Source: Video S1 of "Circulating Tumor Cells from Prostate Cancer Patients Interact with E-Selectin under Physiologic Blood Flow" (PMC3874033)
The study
The authors use flow devices to study how prostate cancer cells, from cell lines and from patients' blood, behave at surfaces carrying E-selectin, an adhesion molecule of activated blood vessel lining. Patient tumour cells are identified with a fluorescent antibody (J591-488) against PSMA, so the authors also compare labelled and unlabelled cells of a line.

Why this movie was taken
It is the unlabelled cell-line example. Human MDA PCa 2b prostate cancer cells (called MDA), with no antibody or fluorescent marker, are perfused (10^6 cells) by syringe pump through a 300 µm microtube coated with protein G, then recombinant human E-selectin, and blocked with milk. Shear stress is 1 dyn/cm2. Single greyscale panel on an inverted microscope, apparently transmitted light; the exact contrast method is not stated. It is one of ten positions filmed along the tube. Printed clock runs from 0 to 3.249 s over 55 frames, about 0.06 s apart. Scale bar 20 µm.

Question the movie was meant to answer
How do unlabelled MDA cells behave at the E-selectin-coated surface under flow?

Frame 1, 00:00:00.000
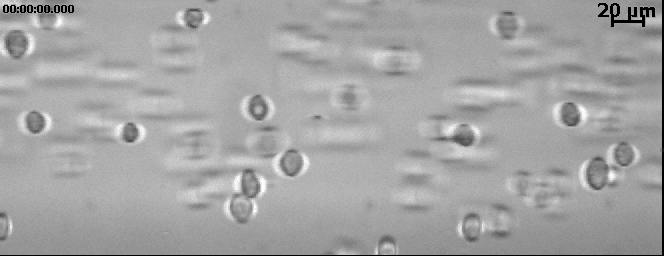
Human prostate cancer cells are being carried through a narrow tube whose wall imitates inflamed blood vessel lining. Activated endothelium displays E-selectin, which in other work binds sialylated, fucosylated glycans, such as sialyl Lewis x, on glycoproteins and glycolipids of leukocytes and some tumour cells. These bonds form and break quickly. Under shear, new bonds forming at the front of a cell as old ones fail at the rear let it roll far more slowly than the fluid. Here protein G probably holds the E-selectin by an Fc tail with its binding domain outward, and milk limits nonspecific sticking. The movie asks whether MDA cells carry working ligands at 1 dyn/cm², without antibody on their surface.

The cells already seem to form two populations. Roughly fifteen are crisp, rounded and probably at the wall, including one touching pair. Many others are smeared along the tube axis, as expected of cells travelling fast in the stream during the exposure, though defocus adds to the blur. The sharp cells' elongation across the flow may come from the curved tube rather than cell deformation. One frame cannot separate rolling from firm arrest, or from slow drift of settled cells; displacement over time must do that.

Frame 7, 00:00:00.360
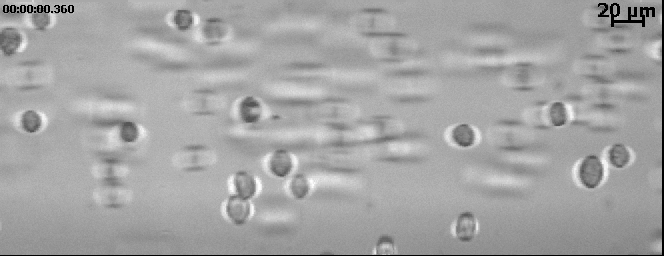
Most of the sharp MDA cells are creeping along the wall in the direction of the stream, as expected if short-lived E-selectin bonds are braking them. In 0.36 s many advance about 2-8 µm, roughly 5-20 µm/s, while at least one barely moves. A nonadherent cell this size at the wall should travel at several hundred µm/s at 1 dyn/cm², so free drift of settled cells now looks unlikely. Speeds differ even between neighbours: the upper cell of the touching pair advances more than the lower. Ligand density, bond number or local coating probably differs from cell to cell.

The earlier count included one cell that was not held: the sharp cell near the upper edge streams away at close to 500 µm/s. Another comes into focus beside the pair, still at nearly 300 µm/s, so it has probably neared the wall without being captured. One held cell, farther above the pair, already shows a sign of turning: a pale spot at its centre shifts about 3 µm toward its upstream side while the cell advances about 5 µm, as a mark on the wall side of a rolling cell would. In most others rotation is not resolved.

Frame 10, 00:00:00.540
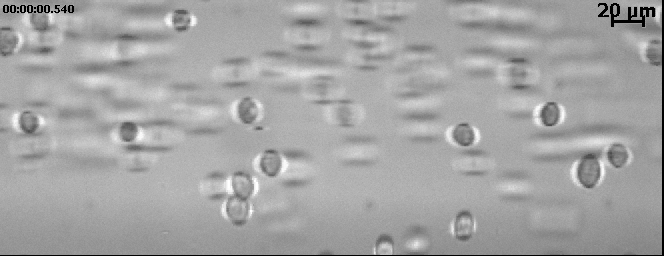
The wall-bound MDA cells keep creeping downstream, but unevenly, as expected when a few short-lived E-selectin bonds carry the load. The cell above and to the right of the touching pair covers about 6 µm in 0.18 s, over 30 µm/s and above the earlier range. The upper right cell slips about 4 µm in the first 0.06 s and then nearly stalls, probably because bonds failed and new ones caught it. Two others hardly move, so they may be paused or firmly held.

The fast cell noted beside the pair is not captured. It slows to about 150 µm/s as it meets the pair's upper cell, then a blurred cell, probably the same one, appears just downstream. It may have ridden over its neighbour into faster fluid. Contact with a held cell was apparently not enough to stop it. Other uncaptured cells pass at roughly 500-700 µm/s, supporting braking by adhesion rather than slow local flow.

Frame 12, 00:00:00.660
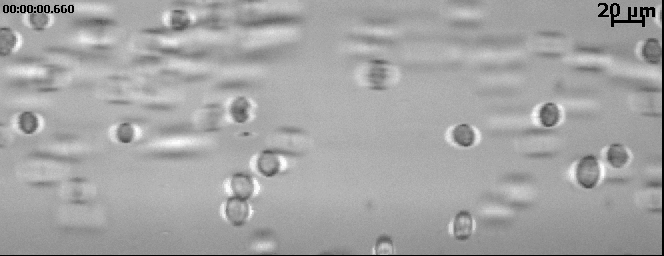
The wall-bound MDA cells stay on the E-selectin, and their grip still varies. The fastest, a cell farther above the touching pair, advances about 4 µm in 0.12 s, roughly 35 µm/s. Several others cover only 1-2 µm, while the pair, the large right-hand cell and some others barely shift. The pair's earlier difference in speed has thus become a shared pause, perhaps because both cells now have enough bonds to resist the drag. The fastest cell's pale spot, central at the start, now lies at its upstream rim as a notch, after about 11 µm of travel. A passing cell overlaps it for part of this time, but a mark on the wall side of a rolling cell should move upstream in just this way, about a quarter turn here, so rolling is now well supported for this cell.

That passing cell crosses over it at a steady 700 µm/s or so, probably too far from the wall to bond. The blurred cell just downstream of the pair also leaves at about 700 µm/s. If it is the cell that slowed there, this fits its having been lifted into faster fluid, though its identity remains uncertain. No new capture is visible.

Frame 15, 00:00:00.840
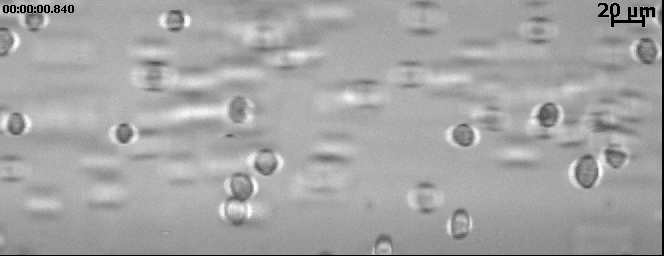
The MDA cells show how unevenly E-selectin brakes them: one slips suddenly while the rest creep or pause. The sharp cell near the left edge barely moves for 0.12 s, then advances about 6-7 µm in the last 0.06 s, averaging over 100 µm/s. Its few load-bearing bonds probably failed together. That is still well below the 780 µm/s or so of a blurred cell passing in the stream, so the slipping cell was either partly tethered or free for only part of that time. Whether it is caught again is not yet visible.

The fastest cell of the last interval, farther above the pair, slows to about 10 µm/s, so high speed was a passing state rather than a fixed property of that cell. The pair and several others still hardly shift, extending their pause. A tiny particle beside the slowed cell drifts steadily at about 55 µm/s, probably in slow fluid close to the wall, so most of these much larger cells are clearly restrained. No new capture is visible.

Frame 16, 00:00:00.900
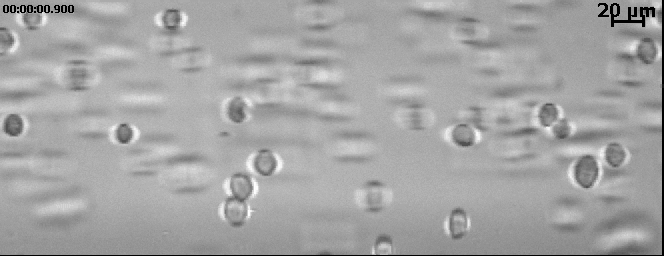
The E-selectin surface appears to regain its hold on the MDA cell that slipped. The sharp cell near the left edge, which had averaged over 100 µm/s, now moves only about 2 µm in 0.06 s, roughly 30 µm/s. Probably new bonds formed before it could leave the wall, or surviving tethers took up the load. The sharp cell at the upper left moves at a similar speed, while the touching pair and several right-hand cells still hardly shift.

A newly sharp cell now touches the upstream side of a nearly stationary cell in the right half. It probably came from the blurred cells just upstream and has neared the wall, where contact with the held cell could slow it. One frame cannot show capture, and the cell that met the pair earlier was not retained. Two uncaptured cells pass at about 540 and 800 µm/s, so flow has not slackened.

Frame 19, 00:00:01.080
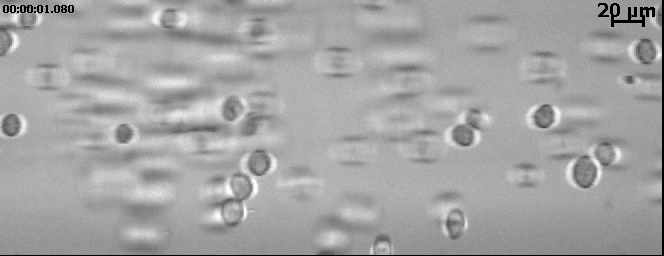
The newly sharp MDA cell beside the held cell in the right half is not captured. It skirts that cell and travels on along the wall at about 270-330 µm/s, reaching the upstream side of the next held cell, which does not shift. That steady speed suggests few or no load-bearing E-selectin bonds: being near the surface, even touching a held neighbour, is not enough without productive binding.

The sharp cell near the left edge that slipped earlier now creeps at under 10 µm/s, supporting recapture. A similar slip ends in contact with another cell: the smaller cell upstream of the large right-hand one hardly moves, then jumps about 4 µm in the last 0.06 s, closing the gap. In the original pair, now only the lower cell creeps.

The cell farther above the pair advances about 3-4 µm while the notch at its upstream rim disappears and its internal pattern changes. Passing cells overlap it for part of this time, but the change carries on the mark's earlier travel across the cell, as expected if rolling has now turned it past the rim toward the stream side.

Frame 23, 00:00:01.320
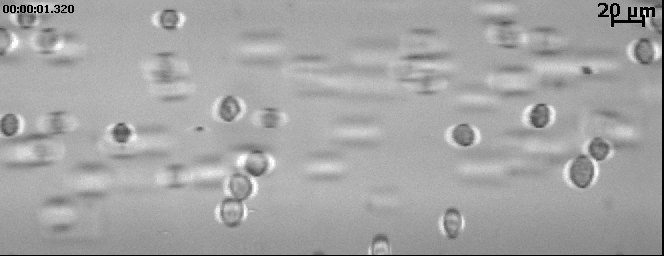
Uncaptured MDA cells show again that running into a held neighbour is not enough for E-selectin to stop them. The cell that had reached the held cell in the right half gets past it and speeds up from about 300 to roughly 550 µm/s, so the contact probably slowed it mechanically, or any bonds were brief. Another, travelling at about 500 µm/s, meets the small held cell in the left half, slows to about 400, shifts sideways and blurs, then leaves at around 650. This fits riding over it into faster fluid, as suspected earlier beside the pair.

The struck cell keeps its grip, moving only 1-2 µm in 0.24 s. Most other bound cells creep at 10 µm/s or less, and one hardly moves. The smaller cell touching the large right-hand one advances about 4 µm while sliding some 3 µm sideways around its shoulder, so the large cell probably deflects it while its own bonds keep it slow. No new capture is visible.

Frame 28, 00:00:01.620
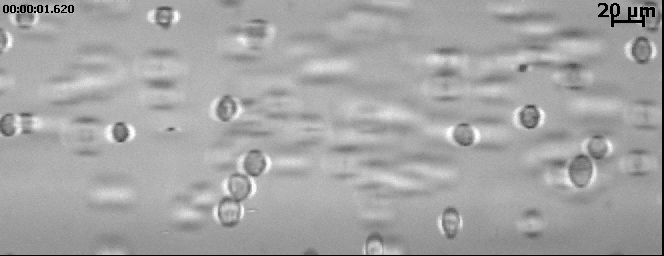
The same E-selectin surface holds MDA cells through slip-and-catch motion and through near-complete stops. In the right half, one cell slips about 4 µm downstream in the first 0.06 s (roughly 60 µm/s), then slows to under 10 µm/s, probably because a few bonds failed and others took up the load. Its downstream neighbour does not measurably move for the whole 0.3 s, although cells stream past, so it probably has more or longer-lived bonds. Most other held cells advance only 1-3 µm, and the small cell beside the large right-hand one has almost stopped sliding.

One uncaptured cell passes close to three held cells in turn, at about 450-600 µm/s. It slows slightly beside the second, then speeds up toward the third, and none is visibly dislodged. Another fairly sharp cell travels steadily at about 500 µm/s. Nearness to the wall or to held cells still does not ensure bonding, and no new capture is visible.

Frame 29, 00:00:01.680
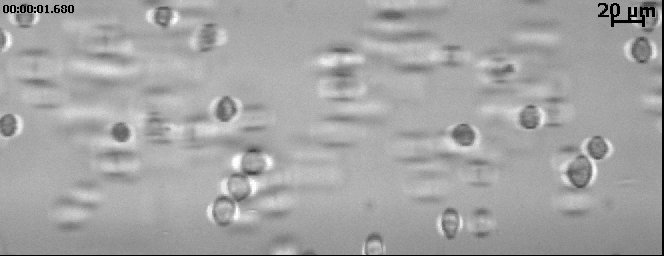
The lower MDA cell of the original pair briefly slips. It advances about 4 µm downstream in 0.06 s, roughly 60 µm/s, while the upper cell of the pair and the bound cell above it shift by 1 µm or less. Each cell's own E-selectin bonds therefore appear to set its hold, since the slipping cell does not drag its neighbours along. A few load-bearing bonds probably failed, although a push from a passing blurred cell cannot be excluded. At this speed it is still well below free-stream velocity, but recapture is not yet shown.

Most other held cells show no measurable movement. Some lose their bright rims, but cells passing out of focus can alter this contrast, so it is not evidence of rolling.

Two fairly sharp uncaptured cells, one at the upper left and one nearing the held cell at the lower right, both travel at about 500 µm/s. No new capture is visible.

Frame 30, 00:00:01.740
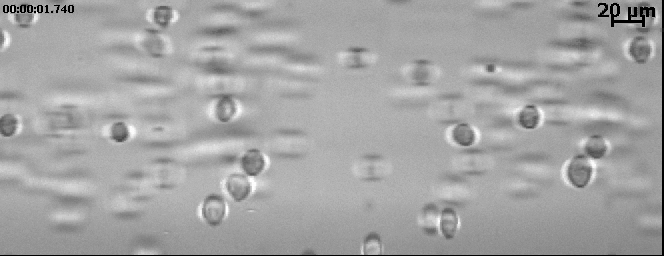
The lower MDA cell of the original pair is still losing ground on the E-selectin. After its 4 µm slip, it advances another 6 µm or so in 0.06 s, roughly 100 µm/s, and a gap now opens between it and the upper cell. A continuing, faster slip suggests too few new bonds formed to replace those that failed. Its speed is still only about a fifth of that of nearby free cells, so remaining or transient tethers probably slow it. It is not yet recaptured. The upper cell and the bound cell above that do not measurably move.

The two uncaptured cells keep going at about 520-550 µm/s. One passes close beside the held cell at the upper left; the other gets past the lower right held cell with no obvious slowing, so it probably passed over it rather than collided. Neither dislodges its neighbour. Most other held cells move 1 µm or less, and no new capture is visible.

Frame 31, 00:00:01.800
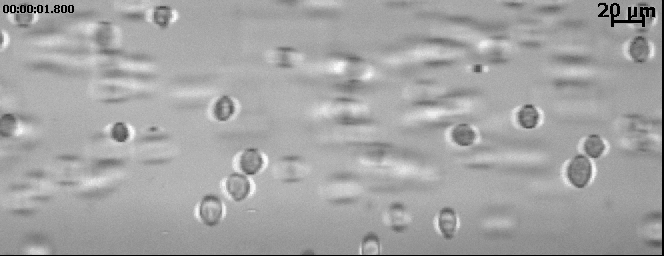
The lower MDA cell of the original pair appears to be braked again by E-selectin. After slipping at roughly 100 µm/s it advances only about 2 µm in this 0.06 s, near 30 µm/s, while its former partner hardly moves. Fresh bonds have probably replaced those that failed, or a surviving tether has taken the load. As with the earlier slip near the left edge, the cell slows before it can leave the surface, but longer tracking is needed to show a secure hold. The bound cell just above the pair creeps about 1 µm, and most others move 1 µm or less.

The uncaptured cell that got past the lower right held cell now seems to slow, from over 500 to about 320 µm/s. The earlier reading of no obvious slowing there therefore needs qualifying: it may have brushed that cell or settled closer to the wall. It is still far too fast to count as captured. The upper left free cell continues at about 490 µm/s, so the flow has not slackened.

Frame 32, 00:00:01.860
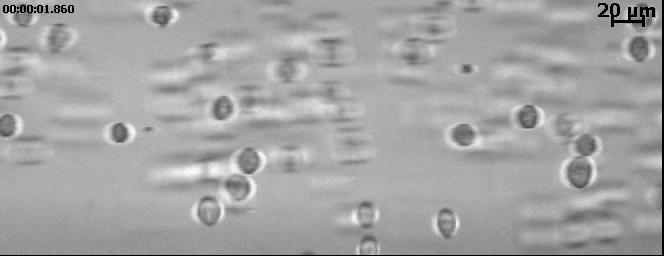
The small MDA cell beside the large right-hand one briefly loses its hold on the E-selectin, having earlier almost stopped sliding. It slips about 4-5 µm along the larger cell's shoulder in 0.06 s, near 80 µm/s, while that cell stays put. A blurred free cell has probably just passed over it at roughly 700 µm/s and now lies just downstream, so a push or disturbed flow may have overloaded a few bonds; spontaneous bond failure would look the same. Recapture is not yet shown.

The lower cell of the original pair now advances only about 1-2 µm, near 20 µm/s, a second slow step that supports renewed braking after its slip. Most other held cells shift 1 µm or less.

The free cell that slowed after passing the lower right held cell stays near 340 µm/s and now comes alongside the bound cell at the lower edge. Its lasting slowness favours travel closer to the wall over a single glancing contact, without capture.

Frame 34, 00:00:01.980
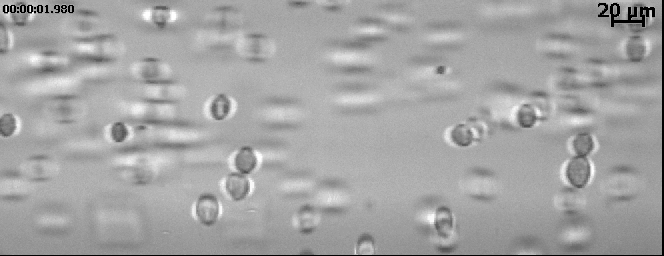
The MDA cells that slipped now look properly re-held by E-selectin. The small cell beside the large right-hand one drops from about 80 µm/s to roughly 10-15 µm/s, still touching its motionless neighbour, and the lower cell of the original pair creeps about 1 µm in 0.12 s. New bonds probably formed within a frame or two of the slip, faster than flow could carry either cell off the wall. The bound cell just above the pair advances about 2 µm; most others move 1-2 µm or less.

The slow free cell at the lower edge falls to about 240 µm/s beside the bound cell there, then recovers to about 360, so any hold was brief. Another, probably the blurred cell that had passed over the small right-hand one, slows from about 540 to near 390 µm/s as it reaches the upstream side of a held cell. Whether it passes or stays is not yet visible, so no new capture can be claimed.

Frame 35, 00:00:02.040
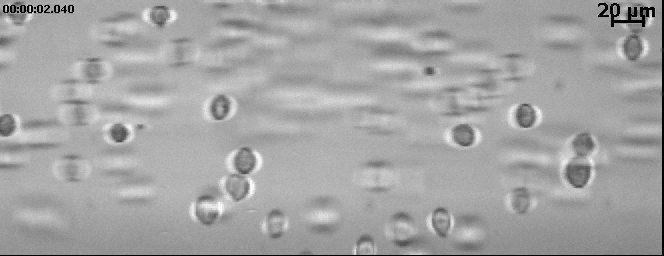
The cell that had slowed at the upstream side of a held MDA cell in the right half was not captured: that held cell now sits alone. The visitor can no longer be identified with confidence among the blurred cells, so it probably passed over or lifted into faster fluid before E-selectin bonds could hold it. Its host does not measurably move, nor does the next bound cell upstream, which has also lost a blurred neighbour.

Held and free cells stay sharply separated. Most bound cells, including the original pair, shift 1 µm or less. The small cell against the large right-hand one has essentially stopped, strengthening the case for recapture, while the upper right cell creeps about 2 µm, near 30 µm/s. Meanwhile a free cell that overlapped the lower right held cell clears it at about 430 µm/s, and the slow free cell at the lower edge continues near 330. This fits productive bonds, rather than proximity alone, deciding which cells stay.

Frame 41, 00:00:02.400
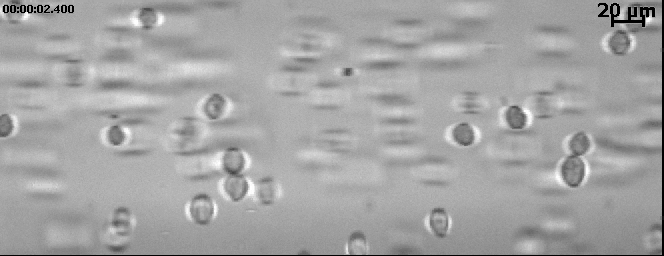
Adhesion to E-selectin keeps held MDA cells at averages of about 2-24 µm/s, but several slip on the way. The cell just above the original pair, now touching the pair's upper member, creeps, then jumps about 3-4 µm in the last 0.06 s (roughly 60 µm/s), moving across that nearly stationary neighbour. A blurred cell has just swept past at about 700 µm/s. In the right half, the cell that slipped before speeds up from under 10 to about 30 µm/s. This starts a frame before a 630 µm/s cell overlaps it, so that cell did not trigger it; spontaneous bond failure, or another blurred cell that had just passed close by, could. The upper left and upper right cells also slip briefly, at about 40-50 µm/s, then slow.

The bound cell farther above the pair advances about 4 µm as its pale central slit shifts to the downstream side, even in moments without overlap. Its mark first moved upstream and now moves downstream, as expected once rolling has carried it from the wall side to the stream side. A cell this size rolling that far would turn roughly 30°.

Three free cells in the lower half hold nearly steady speeds of about 260, 430 and 480 µm/s, passing near held cells without capture. The 430 µm/s cell has just reached the pair's upper cell; its fate is not yet visible.

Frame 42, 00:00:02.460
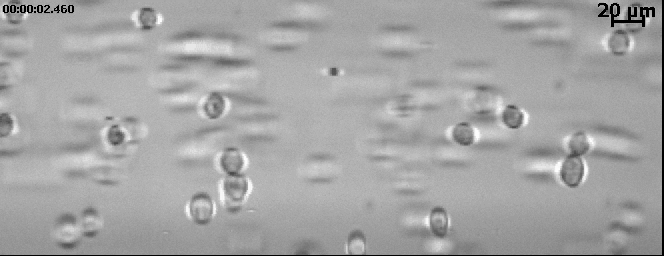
The cell that had reached the original pair's upper MDA cell now overlaps it, having slowed from about 430 to 320 µm/s, while its host moves less than 1 µm. The visitor has probably run into it or begun riding over it. It is still far too fast to be held by E-selectin, so this is not a capture. The cell touching the host from above drops from about 60 to roughly 20 µm/s, suggesting that new bonds or surviving tethers took up the load after its jump.

The right-half cell that had sped up does not regain its hold yet: it advances another 2 µm, near 35 µm/s, as the 630 µm/s cell passes to its downstream side. The small held cell in the left half does not measurably move as a blurred cell reaches it at about 570 µm/s. Such encounters therefore do not always loosen a cell.

At the lower left, a free cell at about 500 µm/s overtakes one near 320, probably because it lies farther from the wall.

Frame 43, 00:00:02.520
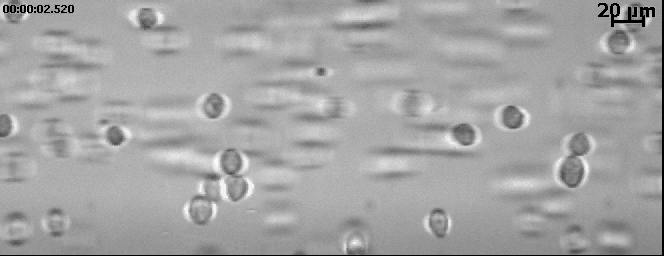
The free MDA cell that ran into the original pair's upper cell is not stopped by it. It gets past, but slows further, from about 320 to roughly 230 µm/s, and now sits just downstream, wedged among that cell, the one touching it from above and the pair's former lower member below. Because it stays fairly sharp, it has probably remained near the wall rather than lifting into faster fluid as earlier visitors seemed to. Crowding by neighbours, brief E-selectin bonds or both could slow it. This is a good opportunity for capture, but one slow step does not show it.

None of its three neighbours moves more than about 1 µm. The right-half cell that had been slipping at about 35 µm/s also nearly stops once the free cell beside it moves on at roughly 700 µm/s. That fits bonds re-forming, though one still interval is weak evidence. A small particle drifts at about 135 µm/s, far faster than the bound cells, so local fluid near them is probably still moving. At the lower left, two free cells continue at about 350 and 530 µm/s.

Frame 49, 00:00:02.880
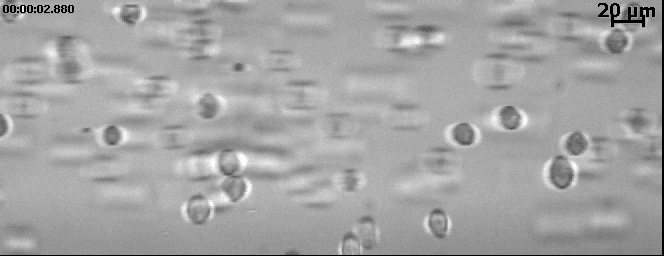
The free MDA cell wedged among the three held cells is not captured. It leaves at about 430 µm/s, then reaches nearly 600, so crowding or very brief E-selectin bonds only delayed it. The three held cells advance just 1-2 µm.

Slow holding can still give way. The large right-hand cell, which had mostly crept at 10 µm/s or less, slips about 4-5 µm over 0.12 s (near 40 µm/s), then slows, opening a gap from its creeping small neighbour. A 700 µm/s cell passes over it during the slip, but movement had probably begun by then, so spontaneous bond failure is at least as likely as a push. The upper left cell slips about 7-8 µm in 0.12 s, then nearly stops, again as if re-caught. Both right-half cells stay almost still, supporting the earlier renewed hold. The cell farther above the original pair advances about 4 µm as its pale mark reaches the downstream rim, the next stage expected of rolling.

At the lower edge, a free cell slows gradually from about 400 to 320 µm/s, probably by nearing the wall, and meets a bound cell there; its fate is not yet visible.

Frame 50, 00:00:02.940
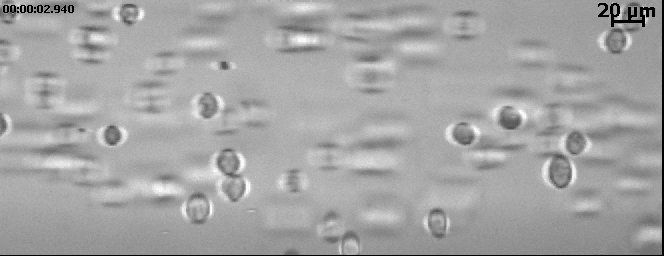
The free MDA cell that met the bound cell at the lower edge is not captured. It slips past at about 380 µm/s, slightly faster than the 320 µm/s or so on arrival, and moves some 4 µm sideways. Its neighbour, moving 1 µm or less, probably deflected it mechanically, and any E-selectin bonds were too few or too brief to hold it.

The recent slips look contained. The upper left cell and the large right-hand cell each advance only about 1 µm (roughly 10-15 µm/s), as expected if bonds have re-formed, though one interval is a short test. Both cells of the original pair and the two bound cells above them also creep 1 µm or less, even though blurred cells have just swept across; most such passages do not break a hold. The farther of those two now shows a notch at its downstream rim. It has hardly advanced since the earlier frame, where overlap hid it, so the notch reflects turning already done rather than a new step.

Another fairly sharp free cell approaches the same group at about 590 µm/s, so flow persists. No new capture is visible.

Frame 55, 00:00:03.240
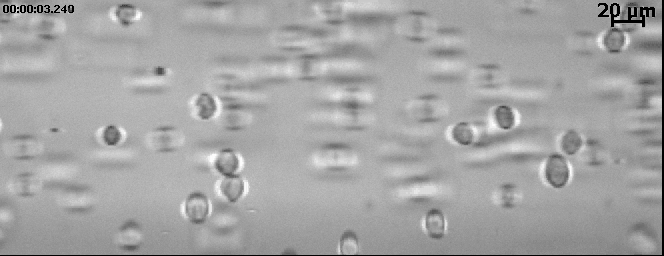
Adhesion to the E-selectin surface settles into slow, quite uniform creeping. Over 0.3 s, held MDA cells advance about 0.5-3 µm (roughly 2-10 µm/s), with no large slip, as expected if bond formation keeps pace with bond failure. The upstream cell of the right-half duo resumes creeping by about 3 µm, so its stillness was a pause. The large right-hand cell and its small neighbour creep 2-3 µm, supporting their renewed hold.

The free cell approaching the group around the original pair is not captured. It slows to about 390 µm/s beside the pair's upper cell, passes, and blurs as it speeds up to 650, probably lifted into faster fluid; the held cells there move about 1 µm. The lower-edge free cell continues at 380-450.

Two tiny particles drift at about 60 and 130 µm/s, so fluid keeps moving past braked cells. Over the movie, unlabelled MDA cells sustain slow adhesion without antibody. One of them, farther above the pair, has turned through roughly three quarters of a revolution in about 33 µm, close to what rolling with little sliding requires. With no E-selectin-free surface here, the movie alone cannot prove specificity. No new capture was confirmed.

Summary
Flow drags MDA cells along a wall displaying E-selectin, and reversible bonds to glycan ligands on the cells probably brake them. Continuous slow travel needs new bonds to form about as fast as old ones fail. From 0 to 3.24 s, most tracked held cells crept downstream about 11-44 µm, averaging roughly 3-14 µm/s, while uncaptured cells passed at about 250-800 µm/s. One held cell visibly turned as it went: a pale mark moved from its centre to its upstream rim by about 0.7 s, back across the cell from about 1.1 s, and to its downstream rim by about 2.8 s. Motion was uneven. One cell slipped at over 100 µm/s by 0.84 s and slowed by 0.90 s. The lower cell of the touching pair slipped at 1.68-1.74 s, leaving its partner, and crept again by 1.98 s. The large right-hand cell, long slow, slipped and slowed before 2.88 s. Faster creepers also caught up with slower ones: by about 2.0 s the bound cell just above the pair touched its upper member, and by 2.40 s it had moved across it. Free cells repeatedly met held neighbours, slowed and left. I confirmed no new capture.

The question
The movie answers this largely. Unlabelled MDA cells divide into a slow, wall-bound group and a much faster group that is not captured, and the slow group stays attached for seconds at 1 dyn/cm². Comparing 0, 0.90, 1.74, 2.40 and 3.24 s shows this clearly. Slow, jerky progress fits selectin-mediated rolling, and the marked cell gives direct support: it turns about three quarters of a revolution in some 33 µm, close to rolling with little sliding for a cell its size. Other cells lack a mark clear enough to follow, so how many roll rather than slide stays open. Initial attachment was not seen. This field has no E-selectin-free or blocked surface, so it cannot prove specificity. It also cannot show whether the antibody changes adhesion; that needs the labelled movie.

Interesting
First, one right-half cell moved only about 1 µm in 3.24 s, and its internal pattern stayed unchanged, while its upstream neighbour crept some 40 µm. It may carry more ligand, or sit on a dense E-selectin patch or a nonspecific sticking point. The arrest is certain here; the cause is not. EDTA or blocking antibody, plus mapping of the coating, would separate these.

Second, slips usually ended within one to three frames. This could reflect rapid rebinding or surviving membrane tethers. I am fairly confident of the pattern, not the mechanism. High-speed imaging with labelled membrane, across E-selectin densities, could test it.

Third, contact with held cells delayed free cells without capturing them. In leukocytes, L-selectin binding PSGL-1 on held cells can aid recruitment; MDA cells may lack such cell-to-cell adhesion. Confidence is moderate, because encounters were few and brief. Counting captures after collisions over longer movies, at several shear stresses and alongside leukocytes, would test this.

